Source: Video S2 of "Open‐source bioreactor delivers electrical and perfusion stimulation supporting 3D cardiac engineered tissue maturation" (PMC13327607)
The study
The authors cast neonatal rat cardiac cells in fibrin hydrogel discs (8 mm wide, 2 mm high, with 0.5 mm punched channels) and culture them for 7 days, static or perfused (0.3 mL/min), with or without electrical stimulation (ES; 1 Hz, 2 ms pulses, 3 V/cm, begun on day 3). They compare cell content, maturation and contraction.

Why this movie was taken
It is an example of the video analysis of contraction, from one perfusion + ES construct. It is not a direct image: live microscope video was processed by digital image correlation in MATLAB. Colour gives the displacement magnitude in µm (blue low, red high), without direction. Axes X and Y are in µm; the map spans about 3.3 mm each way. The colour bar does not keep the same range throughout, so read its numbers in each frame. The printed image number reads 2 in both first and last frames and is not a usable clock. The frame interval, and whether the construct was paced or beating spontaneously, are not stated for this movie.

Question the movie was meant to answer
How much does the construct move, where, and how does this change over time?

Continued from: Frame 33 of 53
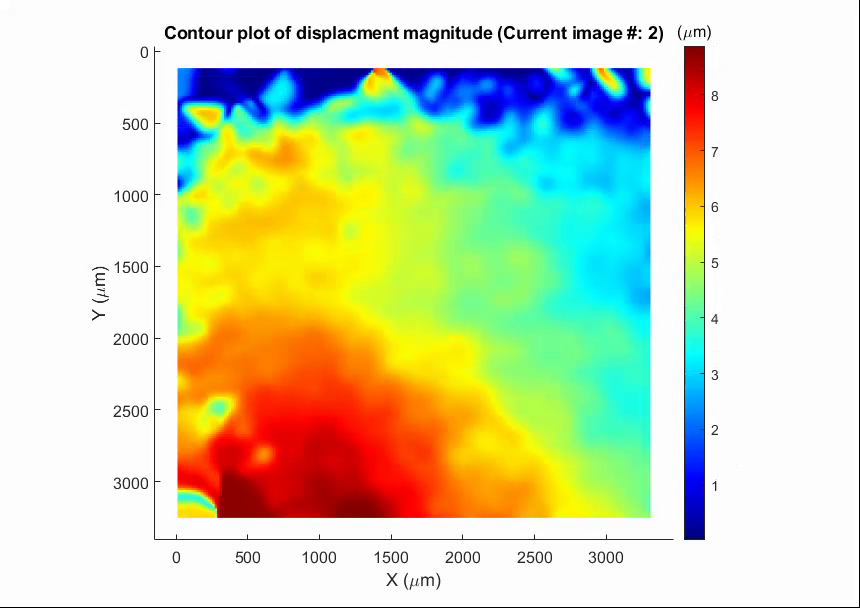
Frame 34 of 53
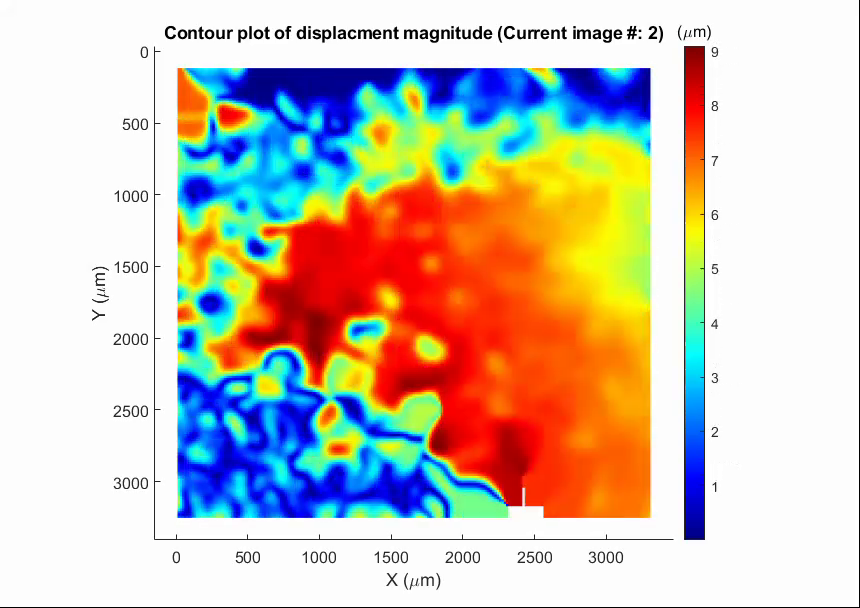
The construct is probably relaxing, and its recoil carries the tissue farther from its mid-contraction reference position, as in the first cycle. In one step, coherently tracked mid-tissue rises from about 4–6 to 7–8 µm, and the opposite end of the central band from about 3 to 5–6 µm. Gains of roughly 2–3 µm across millimetres fit coupled cardiomyocytes and fibrin moving together, with some of it shared bulk motion.

The corner that led at 8–9 µm has broken into 0–4 µm patches, and tissue bordering this break reads 8–9 µm. That supports loss of tracking near 9 µm rather than a sudden return there. The outer border beside the quiet margin also breaks up from only 5–6 µm, so edge effects or a changed appearance may contribute.

Continued shortening cannot be excluded from magnitude alone, but the near-standstill two frames earlier is the likelier peak. The coherent gradient, about 3 µm over 2 mm, implies modest deformation or rotation, so large displacement need not mean large local strain.

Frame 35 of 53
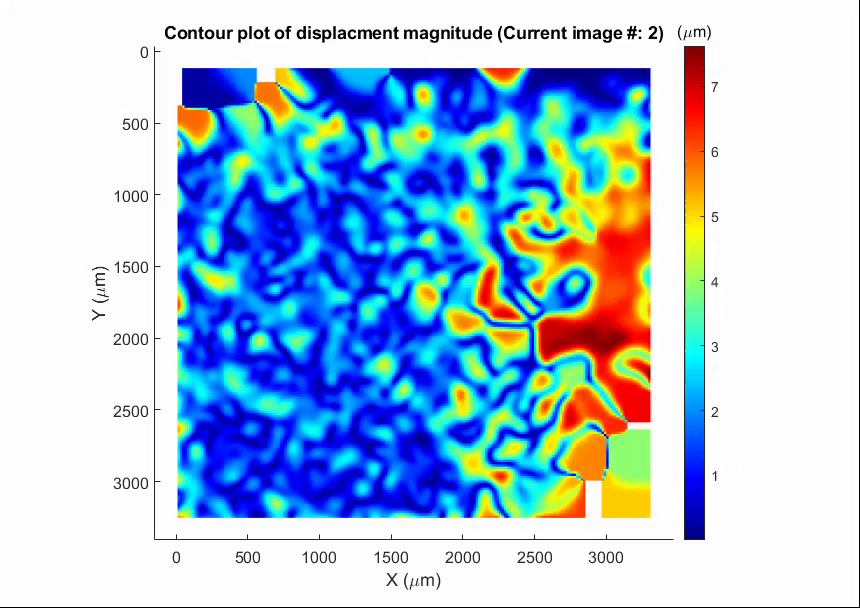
The construct is probably still recoiling away from its reference position, and most of its tissue has now outrun the image correlation. In one step the mid-tissue that moved together at 7–8 µm became 0–3 µm patches with scattered spots of 4–5 µm. Only part of the far side still moves coherently, at about 5 to 7 µm. Where it could be tracked in both frames it gained little, about 0.2 µm, so the coupled cardiomyocytes and fibrin there may be slowing, or changing direction without going much farther from the reference.

The tissue least displaced when the corner led is the last to be lost, as in the first cycle, where the far side also held at 6–7 µm about four frames after the reference crossing. This order supports failed tracking at large displacement, and its repetition suggests that the same uneven mechanics shape each cycle. A wave of excitation is not needed to explain the spreading loss. The full distance back to rest is again hidden. The flat 4–6 µm blocks beside missing values at the far corner are probably false matches.

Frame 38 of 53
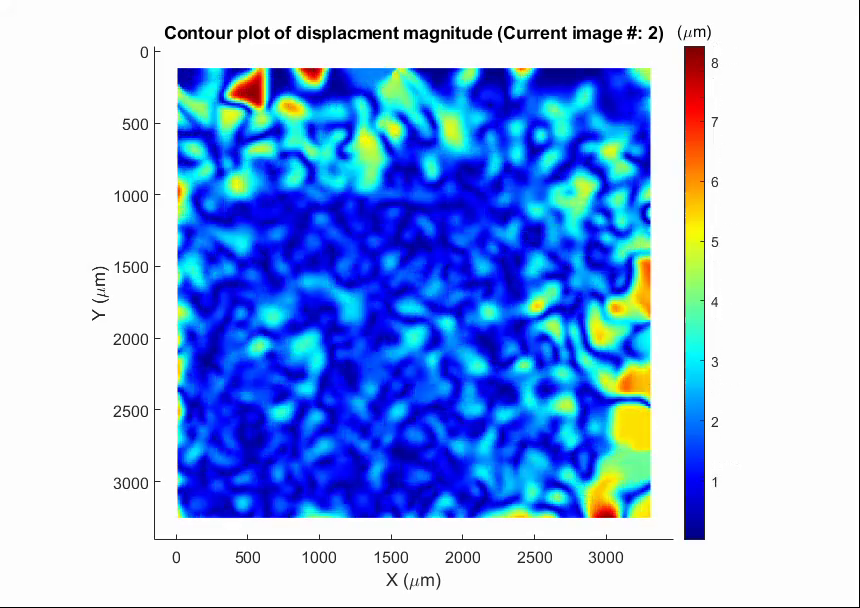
The last part of the construct still being tracked has now moved out of range as well, so the tissue is hidden again as it was in the first cycle. Over these frames the far side, which had been shifting together at 5 to 7 µm, broke into 0 to 4 µm patches from the inside outward, leaving a narrowing border strip near 5 µm and then isolated blocks. The loss runs almost frame for frame as before, so the coupled cells and fibrin are probably recoiling along nearly the same path each time.

The interior stays at about 0 to 3 µm. Its patches rearranged at first, but about half of their pattern now carries over from frame to frame, so the tissue is probably slowing into the tail of relaxation. The loose 3 to 5 µm band beside the quiet margin has also returned, favouring repeated poor matching there over local contraction. How far the tissue lies from its reference cannot be read.

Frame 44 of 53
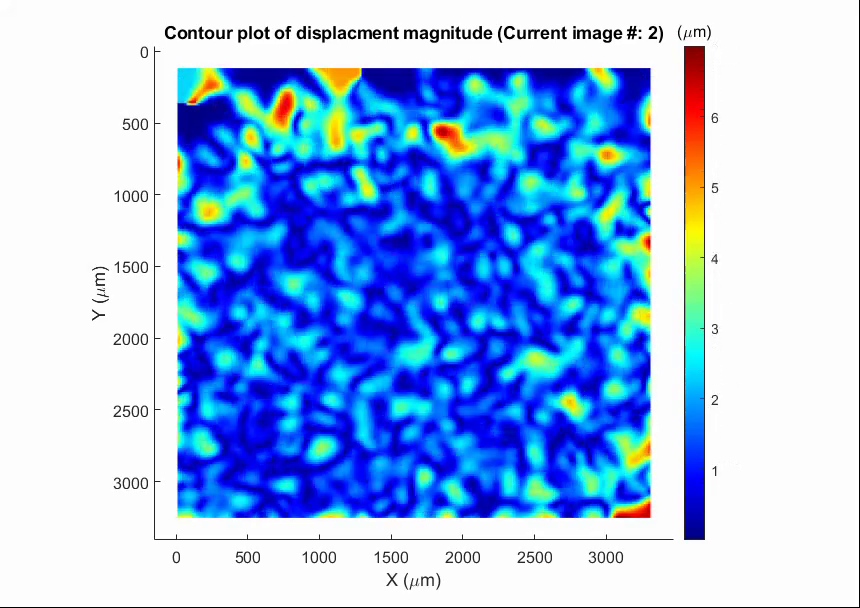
The construct gives no sign of a new beat and is probably easing into rest in the second cycle. Its interior still reads about 0 to 3 µm in patches that increasingly keep their place, and it looks livelier at the end partly because the scale tops out near 7 µm rather than 8. A patch near 3 µm in mid-tissue and one of about 4 to 5 µm toward the far side resemble, by the end, those of the first quiet phase. The relaxed cardiomyocytes and fibrin therefore seem to be coming back to nearly the same resting shape.

The 5 to 6 µm blocks along the outer border and far corner shrink to scattered spots, also as before. They are probably failed matches or the last trace of recoil at the edge, so their fading does not measure how much pull the cells have released.

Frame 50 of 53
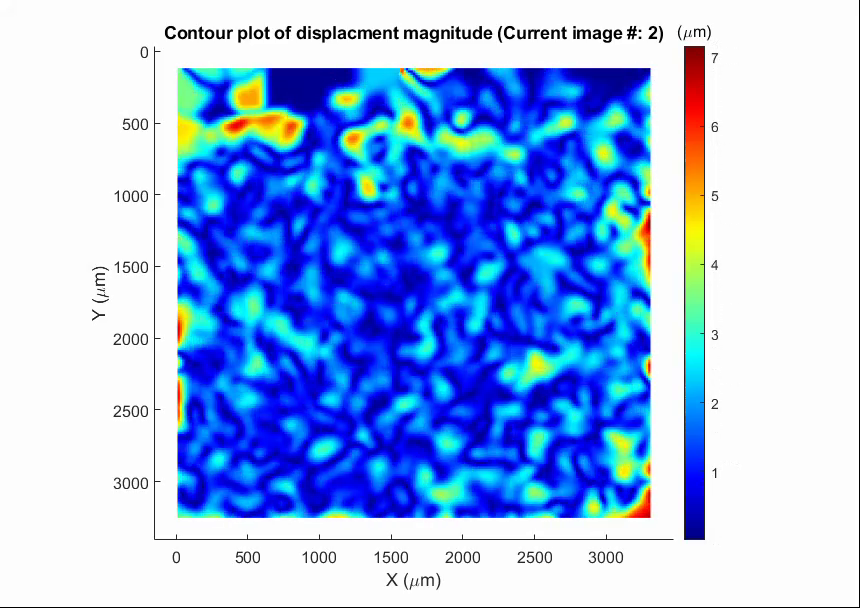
The construct has settled into the still phase of its second cycle, with little net movement and no new beat. The patch near 4 to 5 µm toward the far side holds its place in every frame, and a smaller one of similar size, nearer the quiet margin, recurs throughout, while their surroundings flicker at about 0 to 3 µm.

The same patches marked this stage of the first cycle, so the coupled cardiomyocytes and fibrin probably return to nearly the same resting configuration each time. Fast movement took only about 8 frames of the 29-frame cycle and slow settling several more, leaving most of the cycle still. Such proportions suit a brief twitch followed by rest; a companion perfusion + ES construct, filmed directly, also stays relaxed for most of its cycle.

Beside the quiet margin, 5 to 8 µm blocks change shape every frame next to missing values, so they probably reflect failed matching, not local contraction.

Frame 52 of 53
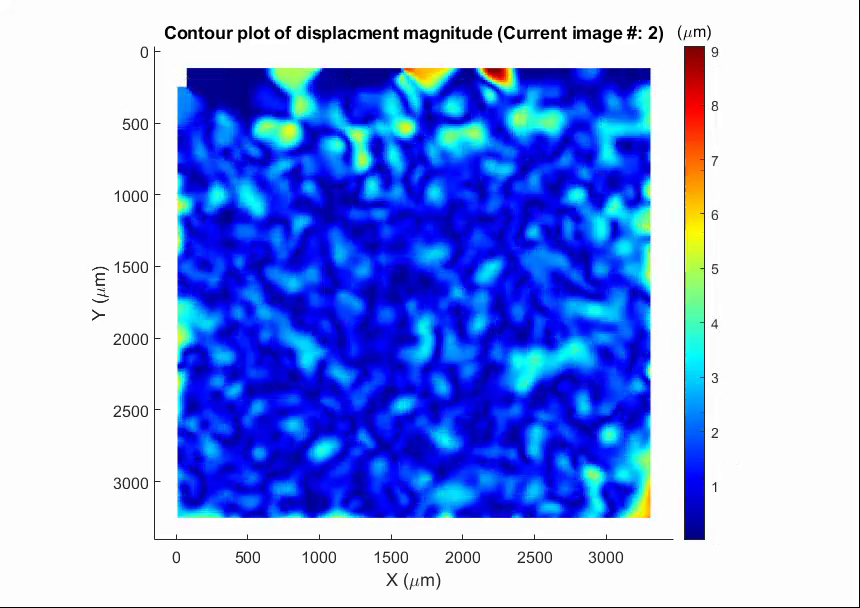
The construct stays at rest in its second cycle, with no new beat. Its interior still reads about 0 to 3 µm and looks calmer mainly because the scale now tops out near 9 µm instead of 7. The lasting patch toward the far side keeps its place at about 3.5 to 4.5 µm but changes outline, so coupled cardiomyocytes and fibrin are probably moving little. The smaller patch nearer the quiet margin fades from about 5 to 3 µm while another spot appears beside it, so it is weaker evidence of stillness.

No new contraction is due yet: the last one broke the stillness at frame 29, and only 23 frames of a 29-frame cycle have passed. The movie therefore supports one complete interval between beats, not two. The coherently tracked 8–9 µm remains a probable lower limit on how far the tissue travels from the reference, and since that reference probably lies within a contraction, the full excursion from rest to peak is larger than the map can show.

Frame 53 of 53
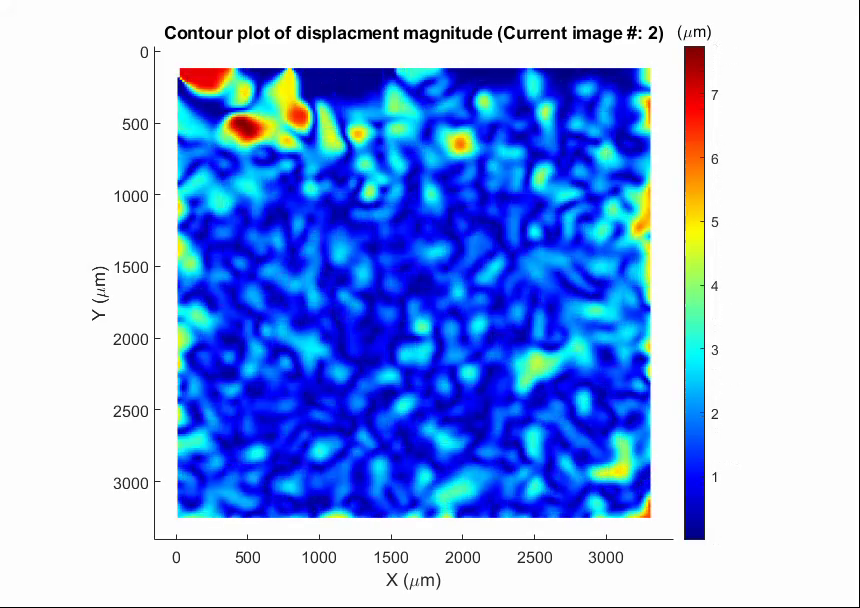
The construct ends the movie at rest in its second cycle, with no new beat. Its interior again reads about 0 to 3 µm, and the lasting patch toward the far side keeps its place near 4 µm with a changed outline, so the coupled cardiomyocytes and fibrin are probably moving little. A spot near the far corner rises to about 5 µm, but it is isolated and no larger than earlier flicker. Beside the quiet margin, blocks of 5 to 8 µm have again re-formed in new places, as expected of failed matching rather than local contraction.

Overall, the movie shows two closely similar, uneven tissue-wide movements 29 frames apart. The first is joined partway through and the second is seen from its sudden start to its slow settling, with a long still phase after each that is probably rest. Displacement was coherent up to about 8 to 9 µm from a reference that probably lies within a contraction; the full excursion, the beat rate in time and the direction of movement remain unread here.

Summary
Cardiomyocytes in a fibrin disc shorten when excited. In cardiac tissue generally, gap junctions spread excitation, calcium release drives the sarcomeres, and the fibrin transmits their pull. Only frame numbers are available as times. Frame 1 lies close to the reference position, mostly below 0.03 µm, but this is probably partway through a contraction, not rest. In frames 2–3 most of the tissue sat 4–6 µm away and nearly stopped, probably at peak shortening. By frame 4 the motion was uneven, reaching 8–9 µm in one corner, probably as relaxation began; the recoil then carried the tissue out of tracking range, region by region, by about frame 9. Movement slowed gradually and the tissue was nearly still in frames 15–28, probably resting. A new contraction broke the stillness at frame 29, passed within about 1 µm of the reference at frame 30 and repeated the first movement from frame 31; the movie ends in the next rest. The phases are inferred: the map gives no direction, but the sudden start, slow settling and long stillness match a companion perfusion + ES construct filmed directly, whose edge is pulled inward for only about 8–9 of some 30 camera frames.

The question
Partly answered. How much: coherent displacement reached 8–9 µm (frames 4, 5, 33 and 34), a lower limit because tracking then failed and because it is counted from a mid-contraction reference; the full excursion from rest to peak is not measured. Where: nearly all the tissue moved, unevenly, with one corner leading; the quiet margin mostly read about 1–2 µm and probably lies outside the tissue. Over time: two similar movements came 29 frames apart, each with about 8 frames of fast motion, then slow settling and rest. The 0–3 µm interiors of frames 9–28 and 38–53 are failed matches and not a size of motion, although their steadiness shows that the tissue is nearly still. If the frames follow the 33 per second of the companion raw movie, the cycle is about 0.9 s, but the interval is not stated here. Pacing, direction and contraction strength are not answered, and one construct cannot show an effect of perfusion or ES.

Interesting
1. The reference image probably falls within the upstroke of a beat, so displacement is smallest during contraction and lost at rest. Fairly confident. This makes the map understate the beat: taken at face value, rest looks like a small random motion. Test: recompute with a reference from the still phase and plot vectors, with calcium imaging or a pacing marker.

2. The tissue revisits the same configuration. Tracked frames one cycle apart agree to about 0.1 µm, and the patches of the first quiet phase reappear in the second. The patch values are false matches, but their recurrence suggests repeatable beats and little slippage of the gel. Confident of the recurrence. Test: correlate the raw frames across many beats.

3. Unevenness repeated: the same corner led and the far side was tracked longest. Uneven cell density, stiffness, channels or attachment could cause this; so could rotation. Confident of the pattern, unsure of its cause. Test: compute strain after removing rigid motion, then compare with cell staining, local stiffness and voltage mapping.

